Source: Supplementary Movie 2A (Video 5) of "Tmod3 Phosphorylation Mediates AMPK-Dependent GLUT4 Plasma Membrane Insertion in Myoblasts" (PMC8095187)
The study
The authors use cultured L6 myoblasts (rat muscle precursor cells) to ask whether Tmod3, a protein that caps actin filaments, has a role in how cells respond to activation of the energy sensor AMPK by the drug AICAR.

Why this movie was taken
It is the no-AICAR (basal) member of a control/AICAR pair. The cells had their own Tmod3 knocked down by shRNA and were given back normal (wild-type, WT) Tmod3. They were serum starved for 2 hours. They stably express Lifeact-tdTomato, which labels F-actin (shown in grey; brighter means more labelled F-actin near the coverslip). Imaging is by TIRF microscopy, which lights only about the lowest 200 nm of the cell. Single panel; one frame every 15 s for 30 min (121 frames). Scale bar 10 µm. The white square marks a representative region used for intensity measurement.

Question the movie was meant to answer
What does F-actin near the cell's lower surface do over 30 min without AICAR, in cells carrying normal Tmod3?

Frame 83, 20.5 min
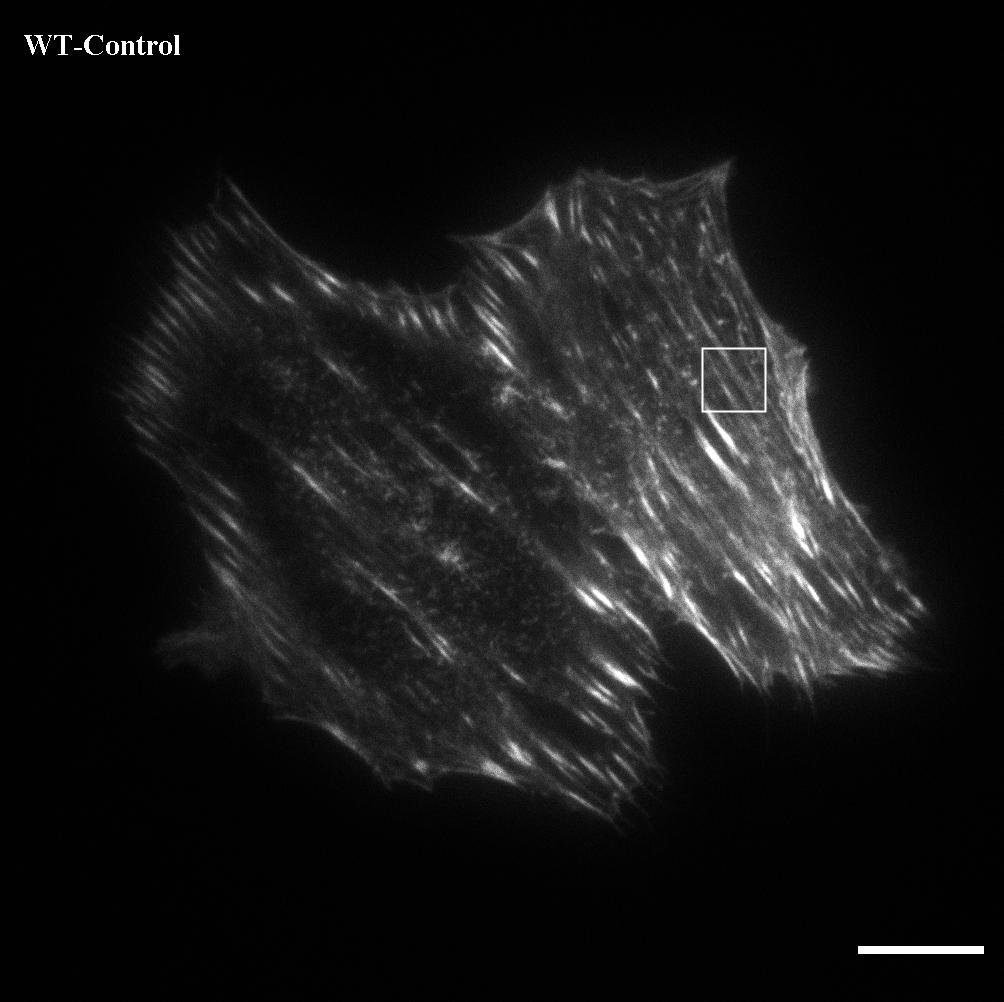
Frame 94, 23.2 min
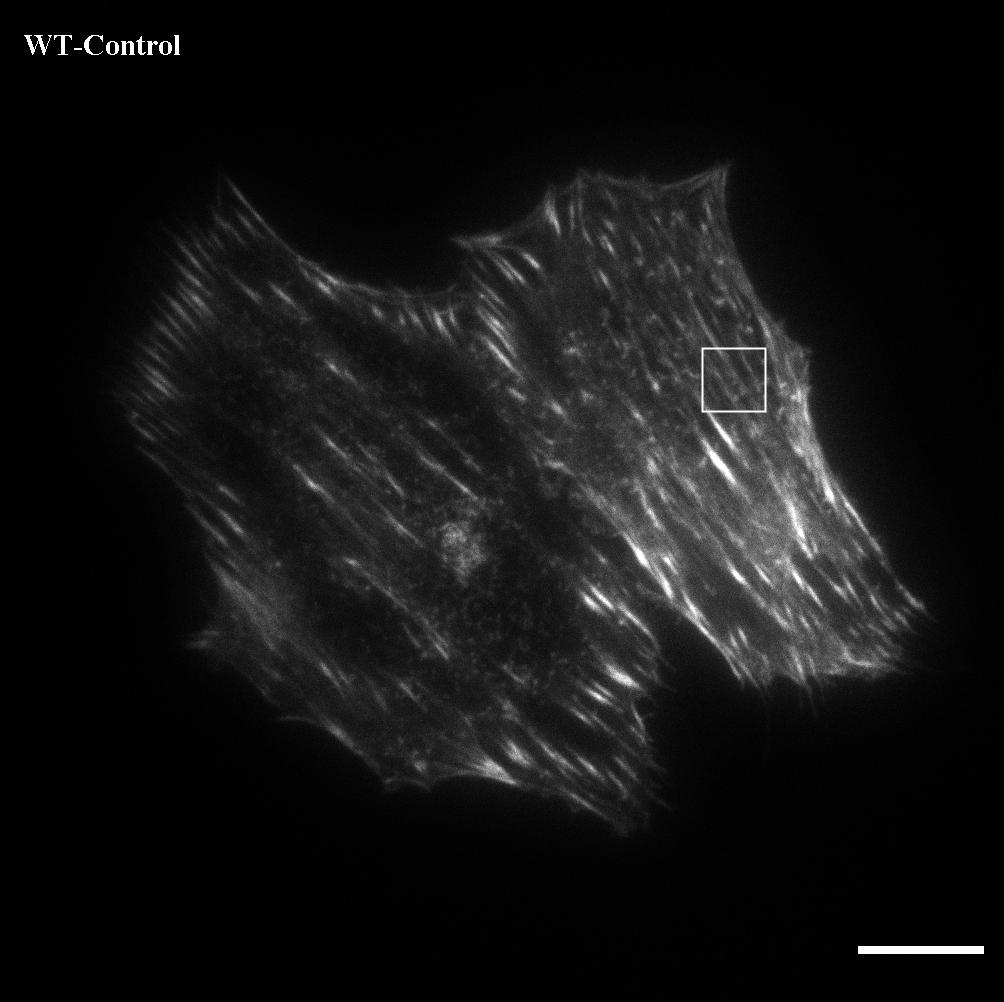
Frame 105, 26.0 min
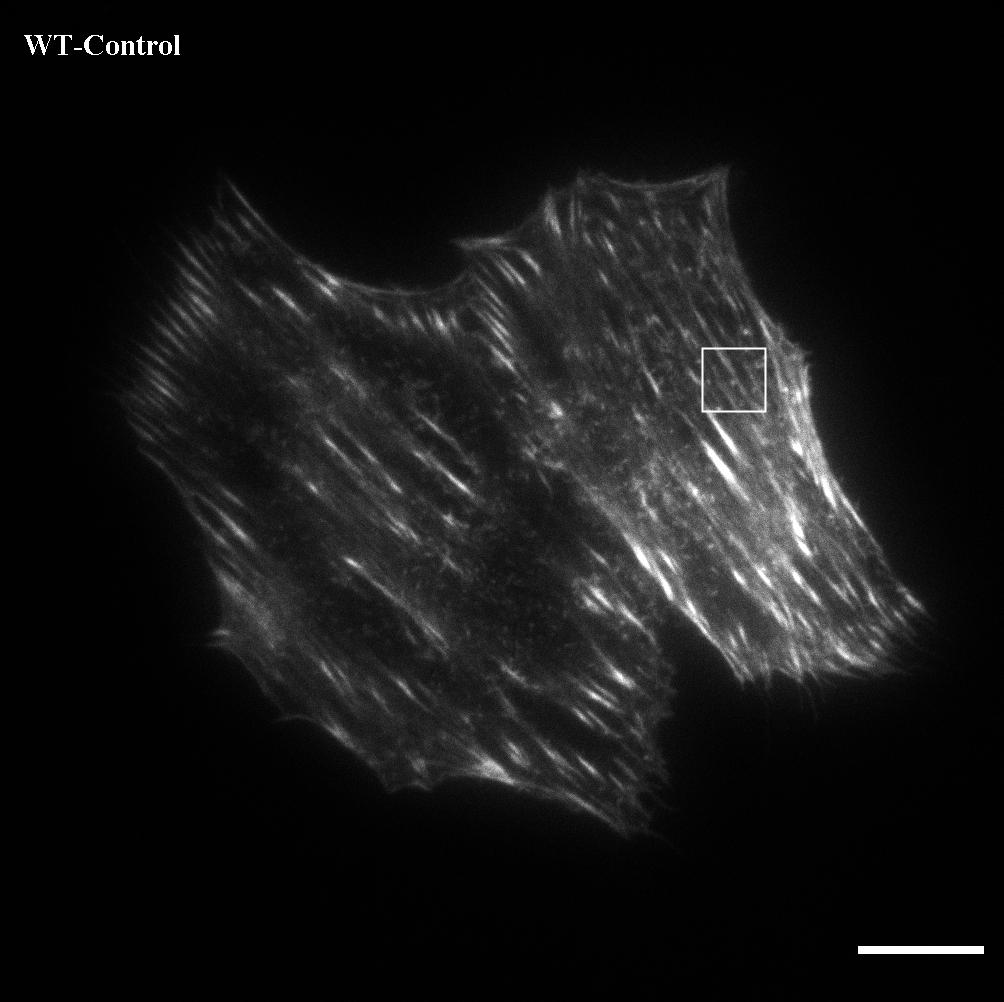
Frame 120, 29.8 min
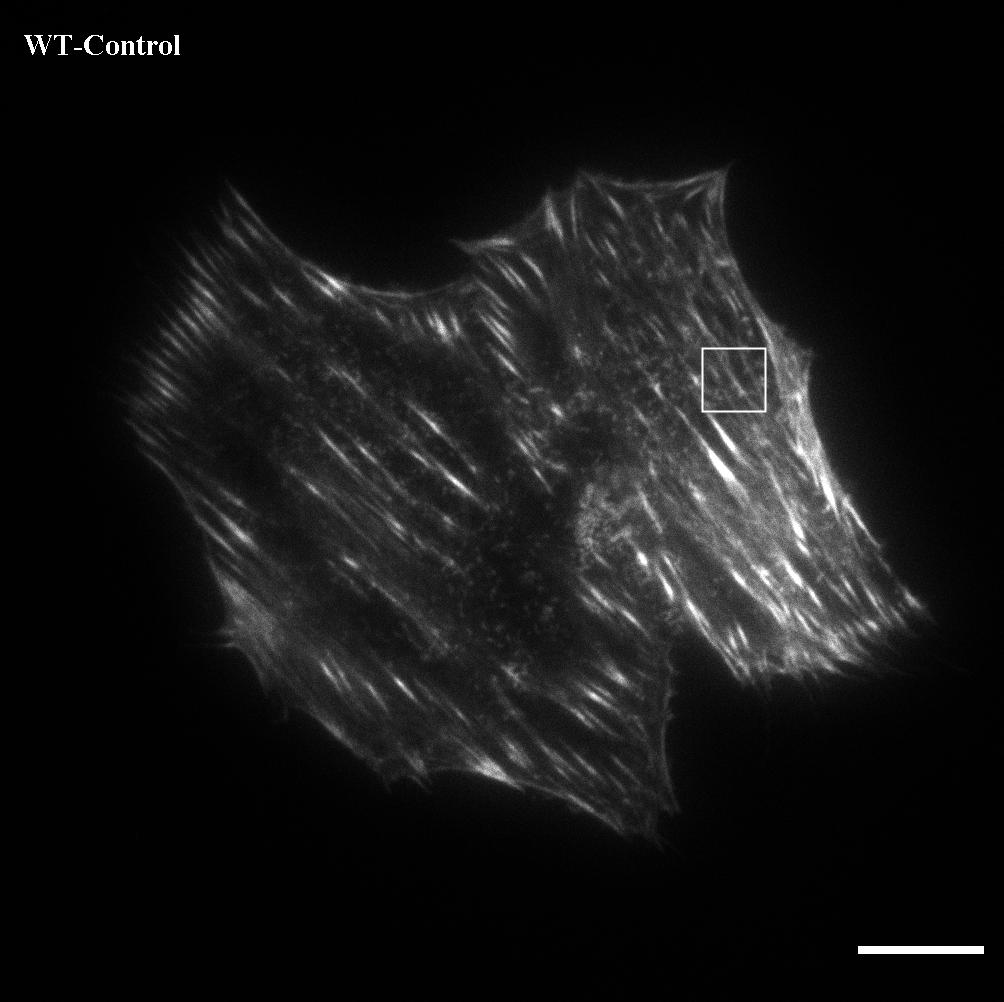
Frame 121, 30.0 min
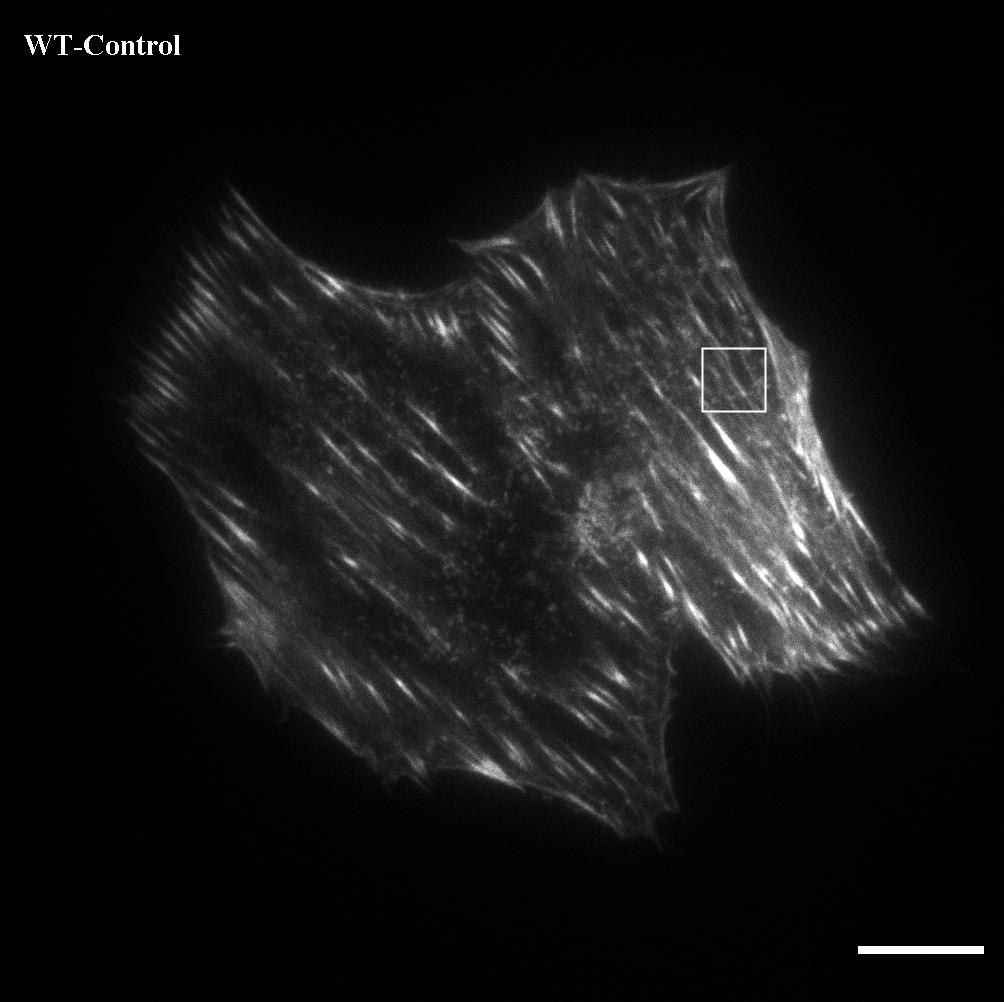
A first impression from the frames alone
A dense actin burst moves up the contact and bulges across the old border line. In the frames, fine F-actin gathers near the border's lower end by about 27.2 min, shifts upward by 29.0 min, and forms a rounded mesh at 29.8-30.0 min, reaching about 3 µm toward the dimmer cell, while the straight border bundle loses its upper part. The movie ends before its fate is known. It could be one cell pushing beneath the other, a wave confined by the contact, or junction remodelling. Invasive actin foci are known in myoblast fusion, but nothing here shows fusion.

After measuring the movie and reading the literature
Actin burst bulges across a cell-cell border
In one event during the last three minutes of the movie, a mesh of actin travels up the border between two touching muscle precursor cells and the actin edge there bulges toward the dimmer cell, much as one of these cells also bulges where it has no neighbour.

Two touching L6 myoblasts share a border marked by a bright bundle at the brighter cell's edge. At frames 107-109 (26.5-27 min) a fine actin mesh appears beside the lower end of this bundle, on the dim cell's side. It climbs the border, its upper front moving at 2.1 µm/min (r = -0.99), and by frames 119-121 forms a rounded mesh of about 12-16 µm². Its signal is about ten times the maximum at this place over frames 61-103, though only about three times that of frame 1, when the border stood further out. Drift, splicing, bleaching and saturation do not explain it. The observation is confirmed, for one event cut off by the end of the movie.

The '3 µm' needs correction. In the one strip that can be measured cleanly, the edge first draws back by more than 1 µm and the upper bundle dims from about 90 to 70. The edge then moves out 2.6-3.6 µm from that position, but only 1.2-2.1 µm past frames 81-101, and about 0.3-1.4 µm past frames 31-61. Much of the bulge regains ground.

Whose actin this is cannot be settled. Both cells carry the same label. Dim-cell patches brighten as much (increment 72 against 71), and the mesh starts on the dim side of the bundle; both go against a confident choice. A dim-side adhesion at the mesh margin stays in TIRF, a weak argument against wedging beneath it.

The likeliest reading (about 55%) is a travelling patch of the brighter cell pushing out its edge. That cell makes two similar mesh bulges on its free right edge, where no neighbour exists, and earlier ones at the upper part of this contact. In WT-AICAR, 1 of 5 other movies with a measurement, two moving meshes or arcs occur where a cell meets a neighbour, frames 30-40 and 68-84. So similar mesh bulges do not need a contact. A wave inside the dim cell is the main rival (about 30%). Cause and mechanism are untested, and nothing suggests fusion.

The two source figures that show this experiment, Fig. 5 and Supplementary Fig. 5, plot regional intensity only, and the passages read do not mention waves or contacts. Ventral F-actin waves of similar speed are published (PMC3206032), as are 1-5 µm lamellipodia overlapping a neighbour in endothelium (PMC7815704). What is left as new is the cell type and one detailed event. The order of drawback, mesh, then bulge was seen once; a two-colour movie with a cadherin marker would test it.

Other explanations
1. Wave in the dim cell along the contact, no border crossing (about 30%). For: starts on the dim side of the bundle; equally bright dim-cell patches; dim-side adhesion persists at the mesh edge. Against: final continuity with the bright cell's edge; no continuous path from the dim cell's frame 88-98 patch.
2. Bright cell sliding UNDER the dim cell (about 10%, a special case of the best explanation, not additional). Against, weakly: adhesion at (600,559) is not lifted out of TIRF, but it lies at the mesh margin.
3. Junction remodelling as the cause (about 10% as a separate process). For: edge drawback and bundle dimming precede the bulge in this 1 event; not checked in the other bulges. No junction marker.
4. Fusion focus (under 3%). The mesh migrates and spreads, and dim-cell interior stays 21-27, so no gross content mixing is seen.
5. Artefact (about 2%): drift, splice, bleaching, saturation checked; neighbouring fibres stay sharp.

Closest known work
Nearest: PMC3206032 (passages read), ventral F-actin waves by TIRF in U2OS, 1.61±1.06 µm/min; integrin waves 16.6±4.5 µm². Same: speed, size, ventral transient mesh. Differs: waves defined as independent of the cell edge.
PMC7815704 (passages read): endothelial junction-associated intermittent lamellipodia, 1-5 µm, about 5 min, overlapping the neighbour after local VE-cadherin loss. Same: size, duration, protrusion at a contact. Differs: endothelium, cadherin imaged; travel along the border not described in the passages read.
PMC10173786 (passages read): lamellipodia-like folds about 0.8 µm at MDCK junctions; mentions separate basal 'cryptic lamellipodia'.
PMC6119192 (search abstract only): junction-based lamellipodia in endothelium in vivo. PMC11634477 (search abstract only): invadosomes in C2C12 fusion.
Left as new: only the setting (undifferentiated L6 myoblasts) and one event's travel along a contact.

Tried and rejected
Ownership by brightness: failed, dim-cell patches brighten equally. Adhesion lift-off: weak, adhesion at mesh edge. Linking the dim cell's frame 88-98 patch to the burst: no continuous path seen. Edge threshold at s = 75-100: unusable, merges with dim-cell adhesions. The same-contact detector also finds 13-15 µm² components at frames 59-62 on the lower bundle, as large as the burst, so area alone does not single out this event and its hits are not event counts. S25A-Control bursts seen by eye, not measured. The drawback-then-bulge order was not measured in any other bulge.

